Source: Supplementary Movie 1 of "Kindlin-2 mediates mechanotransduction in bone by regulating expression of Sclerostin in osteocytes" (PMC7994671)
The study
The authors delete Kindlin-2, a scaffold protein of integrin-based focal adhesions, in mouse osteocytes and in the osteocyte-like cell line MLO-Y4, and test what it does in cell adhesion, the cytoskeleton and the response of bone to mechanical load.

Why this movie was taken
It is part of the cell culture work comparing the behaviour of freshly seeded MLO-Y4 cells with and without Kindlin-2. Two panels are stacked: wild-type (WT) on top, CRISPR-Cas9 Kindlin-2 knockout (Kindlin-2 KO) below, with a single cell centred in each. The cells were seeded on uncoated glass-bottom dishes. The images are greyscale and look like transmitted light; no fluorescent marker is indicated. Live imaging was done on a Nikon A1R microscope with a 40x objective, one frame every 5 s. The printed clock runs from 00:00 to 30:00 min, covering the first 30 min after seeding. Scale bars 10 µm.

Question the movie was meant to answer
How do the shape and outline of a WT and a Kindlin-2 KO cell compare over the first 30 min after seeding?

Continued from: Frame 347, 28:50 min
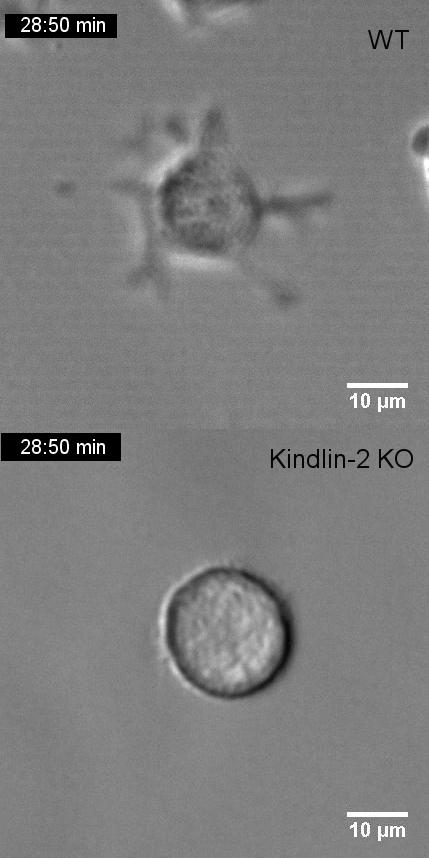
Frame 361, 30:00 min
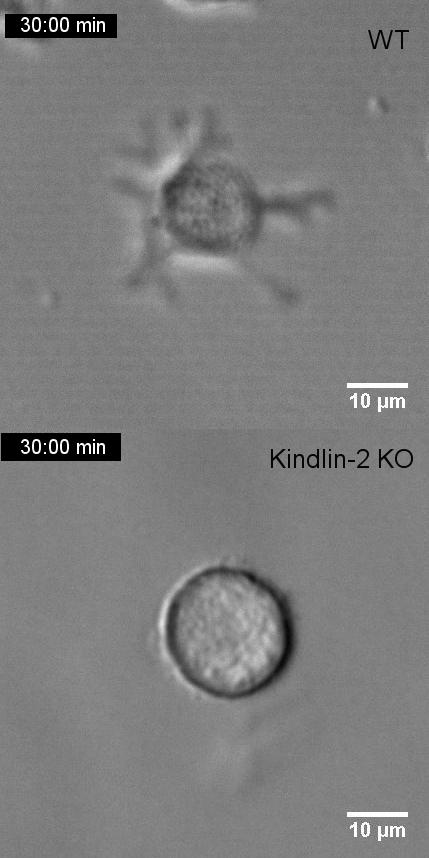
The WT cell ends the half hour branched and apparently anchored, but not flattened, and still remodels its process tips. Its long process loosens its tip into a small fan by 29:15, then splits: one branch extends by 29:50, leaving a forked process about 11–12 µm long at 30:00. Fan-then-fork probably reflects branched actin being resolved into bundles. The neighbouring process again loosens and compacts its tip in place, which suggests anchorage, while the cone-shaped process shortens and folds by 29:25, then re-extends as a thinner shaft. The newer sheet's band stays close to the body between its corner processes.

WT processes now span about 36 µm along the long process, and nearly 40 µm at their widest, around a body of about 16 µm. The knockout cell remains a smooth disc with only tiny rim spikes. Since seeding it has widened evenly by about 1.5 µm, to 20 µm, and has barely widened since 25:00, so any flattening is slight and has no visible lamella. This fits Kindlin-2 helping integrins convert contact into stabilised protrusions, and fibroblasts lacking kindlins are likewise small, round and weakly adherent (PMC4749545). Adhesions are not visible here, and one cell per genotype cannot exclude cell-to-cell variation.

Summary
A suspended cell is kept round by its contractile actomyosin cortex. To spread, integrins must bind the substrate and couple to actin so that protrusions are held. Work in fibroblasts shows that Kindlin-2, with talin, supports both steps (PMC4749545). Both MLO-Y4 cells began rounded (00:00). The WT cell probed on one side, then held a distinct process about 8 µm long by 05:35. It added processes around its margin from 07:00 and a first thin sheet by 08:50, and by 14:00 it extended on nearly all sides. The first sheet's edge then stayed almost in place while the body moved into it, the opposite margin withdrawing by about 4 µm between 08:50 and 18:40. On that opposite side a fan collapsed by 14:40, and a second sheet formed by 18:05, advanced until about 22:30, then folded back by about 5 µm within a minute into a raised edge. The body repeatedly narrowed and re-widened between about 15 and 18 µm, probably through actomyosin tension against anchored processes. At 30:00 its processes spanned about 36–39 µm. The knockout cell stayed nearly round, with only small rim spikes, while its diameter rose slowly and evenly from about 18.5 to 20 µm.

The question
The WT cell changes from a slightly angular sphere to a compact body with branched, continually remodelled processes and transient sheets, while the Kindlin-2 knockout cell keeps a smooth, near-circular outline throughout and only widens by about 8%. For these two cells the movie answers clearly: the difference is visible at 05:35, strong by 14:00 and maintained at 23:30 and 30:00. It answers only partly for the role of Kindlin-2, because there is one cell per genotype, the WT cell was already less round at 00:00, and contact timing and focal height may differ. The WT body never fully flattens, and adhesions are not visible, so failed integrin anchorage remains an inference.

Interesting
First, the WT cell extends narrow, branching processes before its body flattens. This may reflect an osteocyte-like dendritic programme, or simply early spreading on poorly adhesive glass. Confidence is high for the order, low for the cause; compare fibroblasts and fibronectin-coated glass, with actin imaging and Arp2/3 or formin inhibitors.

Second, the knockout cell forms spikes up to about 2 µm long, holds its position while particles drift past, and widens slowly without a lamella. Protrusion initiation and weak contact may survive without Kindlin-2; Mn²⁺-treated kindlin-null fibroblasts on fibronectin also stay mostly spheroid, often with motile finger-like protrusions (PMC4749545). The widening could be slight flattening, swelling or a focus shift. Confidence is moderate for the spikes and the widening, low for contact and for flattening; test with LifeAct, interference reflection microscopy, z-stacks, flow detachment and Kindlin-2 re-expression. Mn²⁺ would be informative: in those fibroblasts it let only about 7% of cells form lamellipodia, so activating integrins alone may not restore spreading.

Third, the two WT sheets fare differently: one edge holds and is filled by the body, the other folds back at about 8 µm per minute between corner processes that largely stay. Local anchorage may decide whether a sheet becomes cell body or collapses. Confidence is high for the edge movements, moderate for contraction against a few firm anchors, since focus could exaggerate body-width changes; test with traction force microscopy, paxillin imaging and blebbistatin.

